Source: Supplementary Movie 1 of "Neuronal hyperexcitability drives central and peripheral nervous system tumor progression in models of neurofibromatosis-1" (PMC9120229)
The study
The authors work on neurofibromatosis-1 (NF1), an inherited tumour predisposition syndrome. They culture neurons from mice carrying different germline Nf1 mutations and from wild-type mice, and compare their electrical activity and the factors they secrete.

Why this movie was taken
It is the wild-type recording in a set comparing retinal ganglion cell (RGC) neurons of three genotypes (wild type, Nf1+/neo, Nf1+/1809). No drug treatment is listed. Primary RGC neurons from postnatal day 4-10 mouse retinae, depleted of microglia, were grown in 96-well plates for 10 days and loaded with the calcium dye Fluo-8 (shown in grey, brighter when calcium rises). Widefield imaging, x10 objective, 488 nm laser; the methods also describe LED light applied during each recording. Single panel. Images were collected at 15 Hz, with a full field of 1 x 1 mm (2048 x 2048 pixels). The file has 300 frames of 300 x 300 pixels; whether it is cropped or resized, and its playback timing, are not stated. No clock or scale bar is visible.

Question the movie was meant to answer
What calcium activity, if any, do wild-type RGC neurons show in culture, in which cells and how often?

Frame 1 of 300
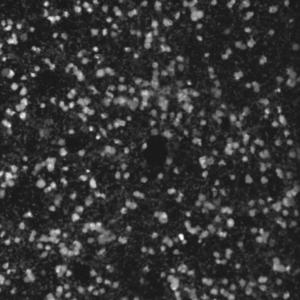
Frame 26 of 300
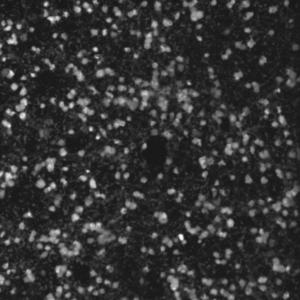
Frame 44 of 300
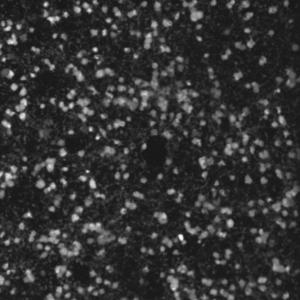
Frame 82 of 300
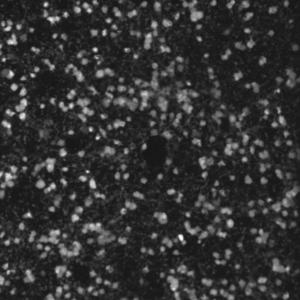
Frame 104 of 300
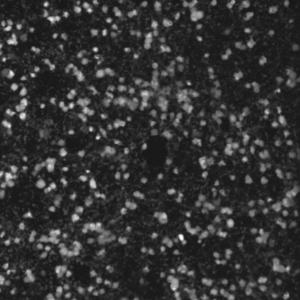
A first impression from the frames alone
The active fraction may report which cells are RGCs, or which are healthy, instead of how excitable RGCs are. Frames: at least 20 bodies fire, they are mostly dim at rest, and most bright rounded somata stay flat throughout. Established knowledge: RGCs are a small minority of cells in the whole retina, Fluo-8 does not identify cell type, and resting intensity mixes dye loading, volume and calcium. Inference: if the bright silent bodies are other retinal cells, or are failing, the roughly one-in-twenty figure describes culture composition. A genotype that changes survival or purity would then change the active-cell count with no change in excitability. Complete loss of neurofibromin is known to let some embryonic peripheral neurons survive without neurotrophins, so survival is a real alternative to test in the mutants.

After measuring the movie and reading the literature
Cells that fire are not the bright ones
In one wild-type retinal culture field, 18 dim sites showed repeated calcium flashes while 361 visible, mostly brighter bodies did not; what those silent bodies are was not tested, and a mutant field (Nf1+/1809) follows the rule only weakly.

The decisive tests, staining the imaged cells for type and death and depolarising them, cannot be run on these files. What follows is about which bodies fire, not what they are.

A dish of dissociated wild-type retina loaded with calcium dye shows hundreds of bright round bodies. After registration, 18 sites show repeated calcium transients (none in the sign-flipped control), while 361 of 367 visible bodies are not at an active site. All 18 are in the dimmest quartile, with resting brightness 12 against 94 gray levels for silent bodies; 17 do not stand out as bodies at rest. The silence is not blindness: small synthetic transients were recovered in 60 of 60 bright bodies. But bodies were found by contrast, so dim silent cells are uncounted, and 18 of 379 is no true active fraction.

Other movies support this unevenly. An Nf1+/neo field before tetrodotoxin shows it fully (29 of 29 active sites dimmer than the median silent body). A second Nf1+/neo field shows it in 32 of 39, and Nf1+/1809 in only 23 of 34, where 21 of the 34 are visible bodies; in these two fields detection in bright bodies was also poor. After the toxin, 29 active sites fall to 5, while 64 % of silent bodies are found again in place and 36 % are not.

What the bright bodies are is inference. The whole retina was dissociated and only microglia were removed. The authors' staining shows about five RBPMS-positive cells in a dense field, yet their Brn3a panel looks mostly positive. Their phase images show flat neurite-bearing somata beside small dark round bodies. I think most bright silent bodies in the two clear fields are other retinal cells, clumps or failing cells (about 0.65). Healthy but quiet RGCs remain possible, and the active cells may not be RGCs.

The further step, that genotype changes the active count and so mimics excitability, is not supported. The paper reports rate per neuron and per active electrode, not active fraction. Active counts (18 wild type, 39 and 29 neo, 34 in 1809) do not follow its pattern, and so few fields cannot test it. A milder concern remains: rates come from a small subset whose identity is unproven.

Impurity of RGC cultures is known. The nearest paper that I opened found 62 % purity with direct Thy-1 magnetic sorting (PMC3519380); Brn3-type markers over-call RGCs in human organoid cultures (PMC13339495). Only the brightness split in these fields is left as new. It is a modest methodological caution.

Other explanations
1. Detection bias. WT: against, 60/60 injections recovered, little saturation; about 0.05. Neo and 1809: a real limit (7/34, 9/60). 2. Counting bias: dim silent cells are missed, exaggerating the contrast; certain to some degree, but it does not make bright bodies silent. 3. Bright bodies are healthy RGCs merely quiet in this window, or with dye near its ceiling. For: no high-potassium test, Brn3a panel. Against: none of 361 moves above 2.6 % while neighbours fire. About 0.25. 4. Clumps or out-of-plane cells. For: 6.5 against 3.7 px footprint. About 0.3 as a contributor to the best explanation. 5. Motion or flicker. Against: 0 sign-flip hits, compact spots, loss after TTX; below 0.02. 6. Active cells are not RGCs (e.g. amacrine cells): not excluded, about 0.3; TTX sensitivity does not identify RGCs. 7. Genotype alters survival or purity and so the calcium phenotype: about 0.1, untested. Rivals 4 and 6 overlap with the best explanation, so figures do not sum to 1.

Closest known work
Nearest opened: PMC3519380. Mouse RGC purity by method: direct Thy-1 magnetic sorting 62 %, immunopanning-magnetic 98 %, contaminants amacrine. Same: RGC cultures are impure without stringent selection. Differs: still positive selection, no activity, no Nf1. PMC13339495 (opened): human organoid RGC-enriched cultures, POU4F 79-95 % by flow but 19-45 % RGCs by single-cell RNA. Same: Brn3-type markers over-call RGCs. Differs: human stem cells, no calcium activity. PMC9120229 (source, opened): same cultures, rate only. PMC7721191 and PMC7711227: search results only. Left as new: only the count of dim active sites against bright silent bodies in these fields. My limited searches found no open paper on it, which is not proof of absence.

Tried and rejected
First ROI detector found only 2-5 active WT cells, because it sampled visible bodies. A residual-peak map gave many sign-flip hits, e.g. 17 against 24 in WT at threshold 6; replaced by the asymmetry map. 'Active count tracks genotype' rejected as an explanation of Fig. 2: 1809 (34) is close to neo (39, 29), and one or two fields per genotype cannot test it. Events per 300 frames: 5 (WT), 4 (neo), 6 (neo pre-TTX), 4 (1809), not showing the published rise, but the frame interval of each file is unknown, so nothing is concluded. Survival without neurotrophins: not testable here.

